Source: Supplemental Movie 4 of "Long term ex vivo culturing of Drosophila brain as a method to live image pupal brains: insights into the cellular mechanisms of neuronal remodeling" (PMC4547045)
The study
The authors dissect whole brains from early Drosophila pupae, keep them in culture medium containing the steroid hormone ecdysone, and film mushroom body γ neurons, whose axons form a dorsal and a medial lobe, during the stage when the nervous system is remodelled.

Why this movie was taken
It tests the role of ecdysone signalling in the filmed neurons. 201Y-Gal4 drives both membrane-bound GFP (mCD8-GFP, shown in grey, outlining the neurons) and a dominant-negative ecdysone receptor (EcR-DN) in the γ neurons. Single panel; two-photon images projected from z-stacks with 1 µm steps. The opening frame is a title card: dissection at 7 h after puparium formation, imaged for 17 h, one z-stack every 15 min. The printed clock gives time in culture and reads 11:45 in the last frame, so the file seems to stop before the stated 17 h. Scale not given.

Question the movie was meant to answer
What happens to the shape and brightness of the γ neuron axon lobes over hours in culture when these neurons express EcR-DN?

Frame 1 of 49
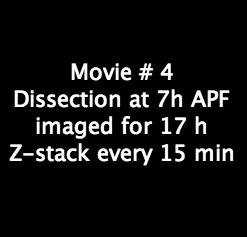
Mushroom body γ neurons are about to be tested for whether they need to sense ecdysone to dismantle their own larval axons. Each neuron sends dendrites into the calyx and one axon down the peduncle, where it splits into a dorsal and a medial branch; the bundled branches form the two lobes. In normal pupae, earlier work shows, ecdysone binds the receptor EcR-B1 with its partner Ultraspiracle and switches on a pruning programme that includes Sox14. The microtubules break down, the branches fragment by roughly 18 h after puparium formation (APF), and glia engulf the debris; the neurons survive and later regrow a medial, adult branch.

Here 201Y-Gal4 drives EcR-DN, which should block this transcription inside the γ neurons even though the medium supplies ecdysone. mCD8-GFP marks their membrane, so smooth, continuous lobes would report retained axons, while beading, gaps and loss of signal would report pruning, with bleaching or changing expression as other causes of dimming.

This frame is a title card, so it shows no neurons. It gives dissection at 7 h APF, when axons are normally still largely intact, and stacks every 15 min; the clock's last reading, 11:45, would correspond to nearly 19 h APF if development keeps pace in culture.

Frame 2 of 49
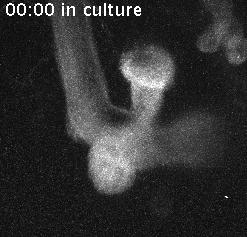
The γ neurons enter culture with their larval axon bundles still in place, so this is the baseline against which any pruning must be judged. mCD8-GFP outlines a broad tract, probably the peduncle, running into a junction from which a stalk with a swollen end rises, probably the dorsal lobe. A fainter, blurred lobe, probably the medial one, extends to the other side, perhaps dimmer because it lies deeper. The rounded, bright swelling below the junction also appears in the study's other brains, so it belongs to the normal γ array and is probably the lateral appendix at the lobe base. Other work shows that this compartment and the lower peduncle keep γ axons during normal pruning (PMC9984194), so the dorsal and medial lobes, not the swelling, are the test of pruning.

The membrane signal is continuous, with no obvious gaps or fragments, although single axons are not resolved. The darker centres of the tract and dorsal tip fit younger axons, probably α′/β′, running inside the γ sheath and poorly labelled by 201Y.

This intactness does not yet show that EcR-DN works, because normal γ axons are also largely whole at 7 h APF.

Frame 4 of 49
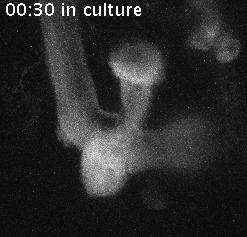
The γ axons hold their larval arrangement through the first half hour, with no sign that pruning has begun. The peduncle, dorsal stalk and medial lobe remain continuous, and even the thin strand bridging peduncle and dorsal lobe survives unbroken. The whole bundle shifts together with its labelled neighbours, so the brain is probably settling in its mount rather than the lobes moving or retracting.

The dorsal tip loses some mCD8-GFP brightness but keeps its outline, while the swelling below the junction stays bright and a faint rounded profile beneath the medial lobe becomes clearer. That uneven pattern fits a slight tilt or change in imaging depth better than membrane loss, though some bleaching is possible.

Only about 7.5 h APF has been reached, if development keeps pace. Normal γ axons would still be largely whole, so this stability shows that the tissue has tolerated dissection so far but cannot yet be credited to EcR-DN.

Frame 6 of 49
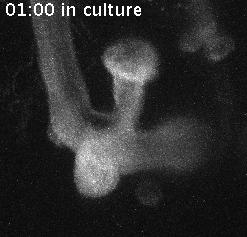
The γ axons still keep their larval bundles at 1 h in culture, roughly 8 h APF if development keeps pace. mCD8-GFP runs unbroken through the peduncle, dorsal stalk and medial lobe, without beading or gaps, and the thin strand between peduncle and dorsal lobe persists. The whole assembly drifts together by similar steps in both 15 min intervals, as expected from a settling brain rather than retracting axons.

The dorsal tip regains about a fifth of its brightness where it meets the stalk, which argues against progressive membrane loss or bleaching as the reason for its earlier fading. The labelled profiles beyond the dorsal lobe blur and fade in the last 15 min, so a small change in depth or tilt remains likelier.

In normal γ neurons, earlier work shows that axonal microtubules break down before the membrane fragments. A membrane marker would miss that step, so intact outlines here cannot yet show that EcR-DN has blocked pruning.

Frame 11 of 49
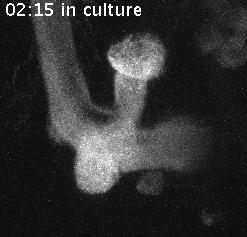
The γ axons keep their larval bundles through 2 h 15 min in culture, roughly 9¼ h APF if development keeps pace, and their membrane signal rises rather than falls. The peduncle, dorsal stalk and medial lobe stay continuous and unbeaded, and even the thin strand between peduncle and dorsal lobe persists.

mCD8-GFP brightens by about 10 to 30% in every part, from peduncle to medial lobe and dorsal tip, so bleaching is clearly not dominating. Rising GFP in the γ neurons could do this, but the rounded profile beneath the medial lobe brightens as well, while the labelled profiles beyond the dorsal lobe blur and fade and a small new profile appears at the end. Continued tilting or a depth change therefore probably contributes. In the last half hour the dorsal tip shows a grainier, more ragged surface. Early fragmentation could roughen it, but the tip neither shrinks nor separates from its stalk, so axon endings coming into better focus is likelier.

Normal axons could still look largely continuous at this age, although in two of the study's other brains the dorsal stalk is already thinning by 2 h in culture. Protection by EcR-DN is only beginning to be tested.

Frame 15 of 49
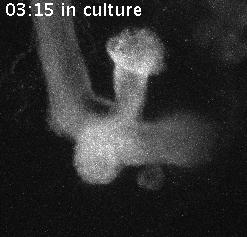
The γ axons keep their larval lobes through 3 h 15 min in culture, about 10¼ h APF if development keeps pace, with no membrane gaps or fragments. The dorsal tip stays rough but gets no rougher over the hour and remains broadly joined to its stalk, so its ragged surface looks less like early fragmentation. The thin strand to the peduncle also survives, though whether it is a process that would normally be pruned is unknown.

The swelling below the junction gradually loses about a tenth of its mCD8-GFP signal, while the junction stays bright and the medial lobe does not fade. Local membrane loss could do this, but the swelling keeps a smooth edge and its small labelled neighbour disappears by 2 h 45 min, so continued tilting or a depth change is likelier.

Fragmentation in normal pupae can be detected from about 6 h APF (PMC3897647), and another brain in this study already shows a granular dorsal tip and a thinner stalk after 3 h in culture. Here the stalk is no thinner than at the start, a first sign that fits EcR-DN protection without yet demonstrating it.

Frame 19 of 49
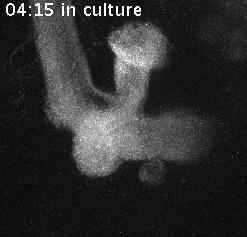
The γ axons keep both larval lobes through 4 h 15 min in culture, about 11¼ h APF if development keeps pace, and show no step toward fragmentation. mCD8-GFP still runs unbroken from peduncle into the dorsal stalk and medial lobe, and the thin strand between peduncle and dorsal lobe survives. The dorsal tip's edge becomes slightly smoother over the hour, the opposite of what advancing fragmentation should do, so its earlier roughness more probably came from focus or tilt.

The swelling below the junction dims a little further but keeps its rounded, smooth edge, so local membrane loss remains unsupported. The small profile beneath the medial lobe now looks more like a ring with a dark centre, as a membrane marker would outline a cell body or a bundle with an unlabelled core; which it is remains uncertain.

The contrast with pruning brains is now visible: in three other brains of this study, whose title cards give no genotype, the dorsal stalk has lost roughly 40% of its signal after about 4 to 4½ h in culture. The stalk here keeps both its width and its signal, which fits EcR-DN protection.

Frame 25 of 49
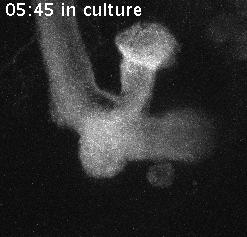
The γ axons still keep both larval lobes at 5 h 45 min in culture, about 12¾ h APF if development keeps pace, so EcR-DN protection is becoming the more plausible reading. In the study's other brains, cultured in the same series, the dorsal stalk has lost more than half its signal by about this time and the medial lobe is fading. Here mCD8-GFP stays continuous through peduncle, dorsal stalk and medial lobe, the stalk keeps its width, and the thin strand between peduncle and dorsal lobe remains unbroken.

The dorsal tip broadens slightly and its dim core stands out more against a bright band where it meets the stalk, the reverse of a shrinking lobe. A small protrusion also appears on its margin away from the peduncle. New growth or swelling is possible, but the assembly drifts slowly throughout and the ringed profile beneath the medial lobe becomes more clearly separate from it, so a continuing tilt explains this more simply.

Because other brains prune in culture on this schedule, culture conditions in general do not stop pruning. A developmental delay peculiar to this brain remains possible.

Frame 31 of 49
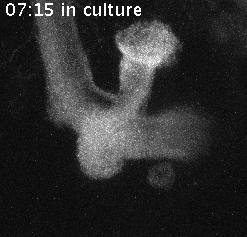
The γ axons still hold both larval lobes at 7 h 15 min in culture, about 14¼ h APF if development keeps pace, which strengthens the case that EcR-DN is blocking pruning. In the study's other brains at this time the dorsal stalk is reduced to a few strands and the medial lobe has lost half or more of its signal. Here mCD8-GFP remains continuous through the peduncle, dorsal stalk and medial lobe, and the thin strand to the dorsal lobe is as sharp as before.

EcR-DN probably keeps the γ neurons from switching on the pruning genes despite ecdysone in the medium, leaving the axon membranes whole. Glia are unlabelled, so whether they have begun to invade the lobes is unknown.

The dorsal tip widens a little more, by about 5%, leans away from the peduncle and becomes ragged on that far margin, with short protrusions. They could be growing axon endings, or deeper axons brought into view. They are unlikely to be fragments, because the tip enlarges and its stalk does not thin. The ringed profile beneath the medial lobe barely moves while the lobes drift, so it is probably a separate structure at another depth, and a slow tilt could explain the change in the tip.

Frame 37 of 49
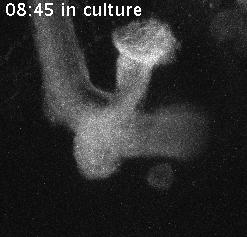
The γ neurons still hold both larval lobes at 8 h 45 min in culture, about 15¾ h APF if development keeps pace. By 8 to 9 h in culture the study's other brains have lost about three quarters or more of the signal in the dorsal stalk. Here mCD8-GFP remains continuous through peduncle, dorsal stalk and medial lobe, and even the thin strand beside the dorsal stalk stays unbroken, so blocked pruning is now the favoured reading. By interfering with EcR inside these neurons, EcR-DN probably leaves the pruning genes off and the axonal cytoskeleton intact, though the membrane marker cannot show microtubules directly.

The peduncle, junction, swelling and medial lobe all dim by a similar 4 to 8% but keep their contours, and the medial lobe neither shortens nor beads; mild bleaching or a depth change explains this better than loss of axons. The dorsal tip's dim core looks faintly streaked, perhaps from bundled axons around an unlabelled core, and its far margin keeps its short protrusions. The profile beneath the medial lobe loses much of its ringed look while those beyond the dorsal lobe become a little clearer, which again fits a slow tilt.

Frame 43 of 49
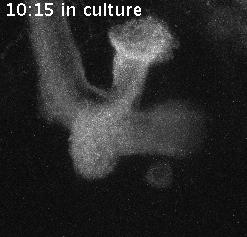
The γ neurons still keep both larval lobes at 10 h 15 min in culture, about 17¼ h APF if development keeps pace. In the study's other brains the dorsal stalk has lost about 80% or more of its signal by 10 to 10½ h in culture, and the medial lobe is faint, so the case that EcR-DN blocks pruning is now strong. mCD8-GFP stays continuous here through peduncle, dorsal stalk and medial lobe, and the thin strand beside the dorsal stalk remains unbroken.

The membrane signal fades by about 15%, but to the same degree in the peduncle as in the lobes, and without beading or shortening. Normal pruning removes the branches and spares the peduncle, so a shared fade points to bleaching, a depth change or lower GFP expression rather than axon loss.

The profile beneath the medial lobe regains some of its ringed look, so its earlier loss was probably a focus effect. Persistent lobes also suggest that the cultured neurons remain structurally sound. Since other brains do prune in culture, a general arrest of development by the medium is unlikely, though this single brain could still be delayed.

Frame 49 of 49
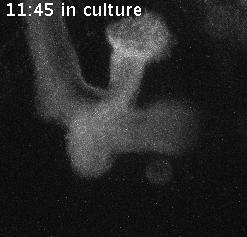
The γ neurons end the movie with both larval lobes in place at 11 h 45 min in culture, about 18¾ h APF if development keeps pace. mCD8-GFP stays continuous from the peduncle through the dorsal stalk and into the medial lobe, without beading or shortening, and the thin strand beside the dorsal stalk remains unbroken. At the same time in culture, three other brains of this study have lost more than 80% of the dorsal stalk signal and about 70 to 90% of the medial lobe signal.

The membrane signal dims by a further 15 to 20% in the peduncle, junction, swelling and dorsal tip, while the dorsal stalk and medial lobe lose little. Pruning would do the reverse, sparing the peduncle and emptying the lobes. The profile beneath the medial lobe fades too, so bleaching, a depth change or lower expression explains this better than axon loss.

EcR-DN has probably kept the pruning programme off within these neurons, despite ecdysone in the medium. Because the other title cards give no genotype and this is one brain, a strictly matched control is not shown here; because the file stops short of 17 h, late or delayed pruning remains untested.

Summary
Mushroom body γ neurons normally dismantle their larval axon branches when ecdysone, acting through EcR-B1 and Ultraspiracle, switches on a pruning programme that includes Sox14 (PMC9880076). Fragmentation is detectable from about 6 h APF and essentially complete by 18 h (PMC3897647), while the peduncle and the lateral appendix at the lobe base keep their γ axons (PMC9984194). Here EcR-DN should block that programme within the γ neurons, while mCD8-GFP shows whether their membranes persist.

The dorsal and medial lobes were intact at 1 h in culture (about 8 h APF) and remained continuous with the peduncle at 4 h 15 min, 7 h 15 min and 11 h 45 min (about 18¾ h APF, if development keeps pace). Neither lobe beaded, broke or retracted, and the dorsal stalk did not thin. The dorsal tip broadened by about 15%, leaned away from the peduncle and grew ragged on that margin. Membrane signal first rose, then faded together in the lobes, peduncle and a separate labelled profile. The assembly drifted, so tilt, depth and bleaching probably contribute. EcR-DN has probably kept pruning off, although microtubules, glia and gene expression were not visible.

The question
The γ neurons expressing EcR-DN retain both axon lobes, with their basic shape, throughout the 11 h 45 min shown (frames 6, 19, 31 and 49). Brightness does not simply fall. The medial lobe gains about two thirds in the first 3 h and ends still about a quarter above its start; the peduncle and dorsal tip rise, then return to near or slightly below their starting levels. From about 6 h to the end, most parts lose a quarter to a third, including the peduncle, which pruning would spare. The swelling at the lobe base peaks before 2 h and ends more than 40% below its start, without membrane breaks.

Three other brains in the study's movies, dissected at 6½ to 7 h APF, lose more than 80% of the dorsal stalk signal and about 70 to 90% of the medial lobe signal over the same hours, with visible beading in the best resolved one. Their title cards give no genotype, but they show that pruning proceeds in this kind of culture, so general developmental arrest is an unlikely reason for the intact lobes here. The role of ecdysone signalling is therefore well supported, though from one brain; the cause of dimming is not separated, and hours 12 to 17 are missing.

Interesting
1. The dorsal tip broadens between frames 6 and 31 and stays broad in frame 49, with short protrusions on its far margin from about frame 25. γ axons that do not prune might keep growing, or younger unlabelled axons might expand the core. I am unsure, because the tip also leans and tilt could do this. Measuring lobe volume in the original stacks, with a second marker for α′/β′ axons, would test it.

2. The swelling below the junction, probably the lateral appendix, fades here with a smooth texture, while in the study's best resolved pruning brain it survives but turns strongly granular. If axons retained at the lobe base normally remodel as their distal branches are cut, EcR-DN may block that too. The textural contrast is clear, but resolution differs between the movies. Matched imaging with a synaptic marker would help.

3. A thin strand between peduncle and dorsal lobe survives from frame 6 to 49. It could be a few axons taking a separate route, or the edge of a sheet seen in projection. Fine strands also persist near this crook in a pruning brain, so its survival is weak evidence for blocked pruning. Single-cell MARCM labelling would identify it.

